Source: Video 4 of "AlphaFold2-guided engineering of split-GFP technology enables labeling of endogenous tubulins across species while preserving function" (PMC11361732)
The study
The authors design an internal split-GFP tag (GFP11-i: a short GFP11 fragment with linkers, inserted in a loop of tubulin) and test it on tubulins in C. elegans, human cells and mouse oocytes. GFP11 fluoresces only when it joins its partner fragment, GFP1-10.

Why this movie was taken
It is one of three short movies of the hypodermis testing tissue-specific labelling. In tbb-2(gfp11-i); Pcol-19::gfp1-10 worms, the endogenous β-tubulin TBB-2 carries GFP11-i and GFP1-10 is made only in the hypodermis, so the signal reports TBB-2 and serves as a microtubule marker there. Worms are alive and anaesthetised with levamisole. Single panel, spinning-disk confocal, 200 ms between frames, 10 s in total; a clock is printed at top left. The signal appears in inverted grey (dark = more fluorescence), as in the matching figure. No scale bar is visible in the frames shown. A yellow arrow is drawn on the frames; the caption does not explain it, but arrowheads in the matching figure mark microtubules of interest.

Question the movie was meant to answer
Can individual microtubules be followed in the hypodermis with this label, and what, if anything, does the marked one do over time?

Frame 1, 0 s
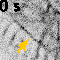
The hypodermis is the worm's outer epithelium, much of it a large syncytium that secretes the cuticle. Microtubules there lie mostly in a thin cortical layer; in other work on this tissue they are largely non-centrosomal, ordered into parallel circumferential bundles over the muscles and meshed in the lateral part (PMC5053806). Each is a polymer of α/β-tubulin that can grow, pause or shrink at its ends, the plus end usually being the livelier. Here endogenous TBB-2 carries GFP11-i and fluoresces only where hypodermal GFP1-10 completes it, so the label marks the lattice along its length as well as unpolymerised tubulin, without microtubules from neighbouring tissues hiding it.

At 0 s, TBB-2 is already incorporated into filaments. A long, nearly straight one crosses the field. Shorter segments lie at a steep angle to it, some roughly parallel to each other, and a dense spot sits where one meets or crosses it; the arrow points toward the stretch of the long filament just before that crossing. The grainy signal beyond the long filament is probably free tubulin plus out-of-focus polymer and noise. Uneven density along the filament could reflect overlapping microtubules, so a single microtubule cannot yet be told from a bundle. The test is whether an end gains or loses length over the next 10 s, or whether the whole filament slides or bends.

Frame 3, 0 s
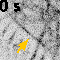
The long TBB-2 filament keeps its near-straight course over these 0.4 s, with the dense spot still where a steeper filament meets it. No end visibly gains or loses length. That is expected: plus ends in this tissue grow at about 0.26–0.35 µm/s in other work (PMC5053806), so hardly more than a tenth of a micrometre could be added, and too little time has passed to call the filament stable. The density along it shifts from frame to frame, within the noise of such short exposures, so these patches need not be overlapping microtubules.

The steeper filament shifts slightly, but not alone: the crossing, the short arrow-side segments and the crowded strands move the same way, by about a filament's width or less. The tissue itself is therefore probably settling in the anaesthetised worm, rather than motors swinging one filament. Much of the shift runs along the long filament, where a straight line gives little of it away. The steeper filament's arrow-side stretch moves somewhat more than its surroundings, so slight bending is possible, but it cannot be separated from this drift.

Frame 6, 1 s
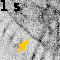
The marked microtubule, or bundle, still shows no resolvable growth, shortening or sliding. Its stretch farthest from the crossing becomes a clear, continuous line by 1 s, but a faint line already lay along the same path at 0 s. TBB-2 there was therefore probably already polymerised and has simply become easier to detect, through slight refocusing or photon noise. New growth over such a length within 0.6 s would also far outpace the rates known from other cells.

The dense spot at the crossing stays in place, though its compactness varies, which fits overlapping polymer better than a travelling particle. The small tissue shift has ended: the steeper filament's arrow-side part now holds position, while the part across the long filament fades in and out, as focus or noise would produce. The short neighbouring segments also fade and sharpen without a steady trend, so the shorter appearance of one at 1 s cannot yet be called depolymerisation.

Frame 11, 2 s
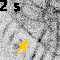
The marked microtubule, or bundle, keeps its straight path and its crossing through this second, but its far stretch becomes harder to detect. That stretch, continuous at 1 s, is patchy for most of the interval, and by 2 s the clear line is confined to the part nearer the crossing. An end shortening by tubulin loss would look like this, but faint signal persisted along the old path just before 2 s, and the same stretch also strengthened too abruptly earlier to be growth. Fading through focus or noise therefore remains at least as likely. If it is depolymerisation, the gap should persist and widen toward the crossing.

The steeper filament gives a useful comparison: its part across the long filament sharpens into a long, straight line midway through, then only the portion near the crossing stays distinct. This appearance and partial loss, without sideways travel, favours focus or noise over movement. The dense crossing persists, consistent with overlapping polymer.

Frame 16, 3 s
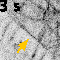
The marked microtubule, or bundle, has not depolymerised in its far stretch: the gap there fills within 0.2 s, along the same straight path, instead of widening toward the crossing. The far stretch is detectable even farther out midway through the interval, then fades again. Such rapid, reversible changes along an unchanged path argue for fluctuating detection of existing polymer, through focus or noise, rather than loss and regrowth of tubulin.

The short stretch just before the crossing is less secure: its TBB-2 signal averages about a third less than during the first second, although at 3 s a thin, sharp line still leads into the crossing. Polymer loss beginning there is possible but not yet shown. The filament also continues past the crossing in several frames, so the crossing is probably not its original end.

The dense spot at the crossing spreads and weakens by 3 s. If it marks overlapping polymer, one filament starting to leave the overlap would weaken it, but slight defocus could do the same. Stronger segments in the crowded region beyond the filament stand out at 3 s, but one frame cannot establish assembly.

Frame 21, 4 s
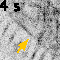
The marked microtubule, or bundle, is probably losing polymer on its crossing side. At 3 s TBB-2 forms a sharp line running into the crossing and past it. Within the next second the stretch just before the crossing thins to about a third of its signal in the first second, and over the last 0.6 s the distinct line repeatedly stops short of it. Shortening from that side would fit, since shrinking usually outpaces growth in other cells. However, faint signal still bridges the gap at times, so focus or noise is not excluded. Real loss should leave a gap that widens away from the crossing.

The continuation beyond the crossing stays detectable until about 3.6 s and is not clear at 4 s, so it weakens after the gap has begun to open. That order hints at a break beside the crossing rather than an end shrinking through it from beyond, but the signal is too noisy to decide.

The far stretch keeps its straight path and is faintly traceable farther out by 4 s, arguing against loss there. The dense spot becomes compact again beside the steeper filament without regaining its earlier strength, as expected if the marked filament now adds less polymer to it.

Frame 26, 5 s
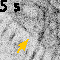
The marked microtubule, or bundle, now looks more likely to be shortening from its crossing side. The gap seen at 4 s is faintly bridged once early in this second, then the distinct TBB-2 line stops short of the crossing in every later frame, and by 5 s its clear end lies well back along the same straight path. A gap that persists and widens is what tubulin loss from an end predicts. The retreat is slow, though: the end barely moves until the last 0.2 s, and faint signal remains ahead of it, so part of that final jump could be noise or focus. Renewed signal there would argue against so large a jump.

The far stretch fades and returns on its old path, giving no sign of loss from that side. The steeper filament persists, and by 5 s its dense region spreads along its own axis, while the spot at the crossing has weakened to about the steeper filament's own level. A spot made by two overlapping polymers would change in this way on losing one of them, which supports overlap as its source.

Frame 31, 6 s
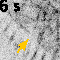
The marked microtubule, or bundle, keeps shortening from its crossing side, and the retreat begins to quicken. TBB-2 signal first returns within 0.2 s beyond the clear end seen at 5 s, on the same straight path, so the final jump there was mostly a detection dropout; regrowth over that length in 0.2 s would be implausibly fast. From about 5.5 s the end then draws back along the same line. The gap before the steeper filament, roughly a quarter of the distance from the crossing to the far end early in this second, reaches about two-fifths by 6 s and never closes.

A stretch simply lying out of focus would leave a constant gap, whereas this one widens in order, away from the crossing, as tubulin loss from an end predicts. The polymer still ahead of the retreat stays on its old course, so the filament is not sliding or bending away. The far stretch remains intermittently traceable, so loss from that side is unsupported.

Beyond the marked filament, a short steep strand that was not distinct at 0 s becomes consistently detectable. It could be assembling or coming into focus. Loop-like strands in the crowded region appear too briefly to count as assembly.

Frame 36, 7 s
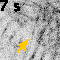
The marked microtubule, or bundle, is very probably depolymerising, and this second holds its fastest shortening. Its thin leading stretch still reaches part of the way toward the crossing at 6 s; over the next 0.6 to 0.8 s the end draws back along the same straight path by nearly a third of the distance between the crossing and the far end, roughly five times faster than during the slow retreat before about 5.5 s. By 7 s only a diffuse patch of TBB-2 signal remains where the end has arrived, and about three-quarters of that distance is empty. A switch from slow to fast loss fits dynamic instability, in which an end without a stabilising cap sheds tubulin quickly; a better-bound or bundled stretch giving way to an unprotected one could also explain it.

The steeper filament and a short segment on the arrow's side are sharp at 7 s, and the strands beyond the lost stretch do not dim, so general defocus is a poor explanation and local tilt a weak one. The far stretch also becomes faint, but it has faded and returned before. The short steep strand beyond the marked filament persists through this second, so it is no passing flicker, though growth cannot be told from a change of focus.

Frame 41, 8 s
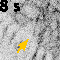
The marked microtubule, or bundle, has nearly stopped shortening. At 7.2 s a line of TBB-2 signal still runs into the place where the diffuse patch lay, and through 8 s its end stays within about a filament's width of that place, with only a faint remnant of the far stretch left. The length lost before 7 s does not return: everything from this remnant back to the steeper filament is empty. An end that halts after losing most of its length could have met a stabilised stretch of lattice, an overlapping second microtubule or a protected end, but the label cannot show which, nor which end shrank.

The steeper filament and the short arrow-side segments flicker but recur in place, so widespread microtubule loss or general defocus would not explain the change. Local tilt is unlikely, because the emptied stretch cleared in order from the crossing outward and the polymer just beyond it did not dim.

The short steep strand beyond the old path remains, and fainter signal now reaches from it toward that path in some frames. This could be a growing neighbour, but the signal is too patchy to follow an end.

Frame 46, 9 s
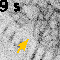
The marked microtubule, or bundle, neither regrows nor shortens measurably during this second. The stretch that lost TBB-2 signal, from the remnant past the arrow's target to the steeper filament, stays empty in every frame. That absence of recovery strengthens depolymerisation over the passing fades seen earlier.

The remnant of the far stretch reappears as a thin line by 8.2 s, then breaks into a diffuse patch and scattered spots, and by 9 s a short, patchy line ends in the same region. The end is therefore probably paused, though slow loss within the flicker cannot be excluded. Rescue, the switch back to growth, would require the line to extend again toward the steeper filament, and it does not.

The steeper filament and the short arrow-side segments flicker but recur in place, so the loss remains local to the marked filament. Beyond it, the short steep strand now extends as a longer, thin line nearly to the marked filament's old path. Growth of a neighbouring microtubule would produce this, showing that assembly can go on close to a site of loss, but entry into focus is not excluded. The other crowded strands rearrange too erratically to follow.

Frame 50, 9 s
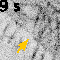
The marked microtubule, or bundle, is most likely paused after its shortening: the TBB-2 remnant neither extends toward the steeper filament nor clearly retreats. A short line on the old path is distinct midway through the interval and ends in about the same region each time it can be traced. By the last frame only two patches mark that region, which is within its usual flicker.

Most of the lost length stays empty, but in these last frames faint signal appears on the old path right beside the steeper filament, reaching toward the arrow's target. It does not connect with the remnant, so it is not rescue of the marked end. It could be polymer growing from the crossing side, the nearby steep strand reaching that place, or a change of focus; four frames are too few to choose.

The steeper filament persists near the crossing, and the short arrow-side segments sharpen again. Uniform bleaching or general defocus would have dimmed these too, so local depolymerisation remains the best reading. Over nearly 10 s, the label has let one filament be followed through slow, then fast shortening and a halt, without visible rescue, but whether it is a single microtubule, and which end shrank, remain unresolved.

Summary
Hypodermal microtubules are polymers of α/β-tubulin whose ends can grow, pause or shrink independently of their neighbours. Here endogenous TBB-2, completed by GFP1-10 in the hypodermis only, labels the polymer along its length. For the first 2 s the marked microtubule, or bundle, kept a straight path to a crossing with a steeper filament. Its brightness flickered, but gaps refilled too fast for regrowth. From about 2 to 3 s the stretch next to the crossing thinned, and between 3 and 5 s the visible end drew back slowly, passing the arrow's target at about 4 to 5 s. From about 5.5 s the end retreated roughly five times faster, and it stopped near 7 s, with about two-thirds to three-quarters of the length between crossing and far end gone. This is very probably depolymerisation in a slow and then a fast phase. From 7 s to the end, a faint remnant held its place without visible rescue. The dense spot at the crossing weakened to the steeper filament's own level, as expected if an overlapping polymer had left it. The steeper filament and the short arrow-side segments flickered but recurred in place, so the loss was local.

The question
The movie answers the question largely. The label lets one filament be followed in the living hypodermis, and the marked one very probably shortens from its crossing side. TBB-2 signal runs nearly to the crossing at 0 s and stops well short of it at 5 s; by 7 s only the far remnant is left. The stretch empties in order, from the crossing outward, which a moving end explains better than uniform fading. Neighbours that remain, and strands just beyond that brighten, argue against bleaching, general defocus or local tilt. The movie cannot establish whether this is a single microtubule, which end shrank or, without a visible scale, how fast in micrometres. Levamisole has been reported to inhibit GFP::TBB-2 dynamics in this tissue (PMC5053806), so even a calibrated rate might not be that of an untreated worm. Noise makes any single frame unreliable; the evidence is the sustained, ordered loss.

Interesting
1. The lasting loss began beside the crossing, while signal still continued past it at 3 s and weakened only at about 4 s. Severing there could have exposed an unstable end; ordinary catastrophe, the switch to shrinking, at an end near the crossing is also possible. The order slightly favours severing, but confidence is low. Comparing many crossings, with a plus-end marker and with katanin or spastin reduced, would test this.

2. Neighbours behaved differently. The steeper filament persisted, perhaps because it is bundled, better stabilised or simply not yet in catastrophe. A second steep strand beyond the marked filament became detectable from about 5 to 6 s and lengthened toward the old path by about 9 s, so assembly may go on beside loss. I am fairly sure of the differences, but not of their causes, and focus could explain the new strand. Longer recordings in several focal planes, with a plus-end marker, would help.

3. Shortening went from slow to fast and then halted, leaving a remnant after 7 s. Lattice-bound proteins, a protected end or an overlapping second microtubule could slow or stop loss. Confidence is fairly high for the change of speed and the halt, and low for the cause. Kymographs from many filaments and a second label for candidate stabilisers would test whether ends stop at particular sites.

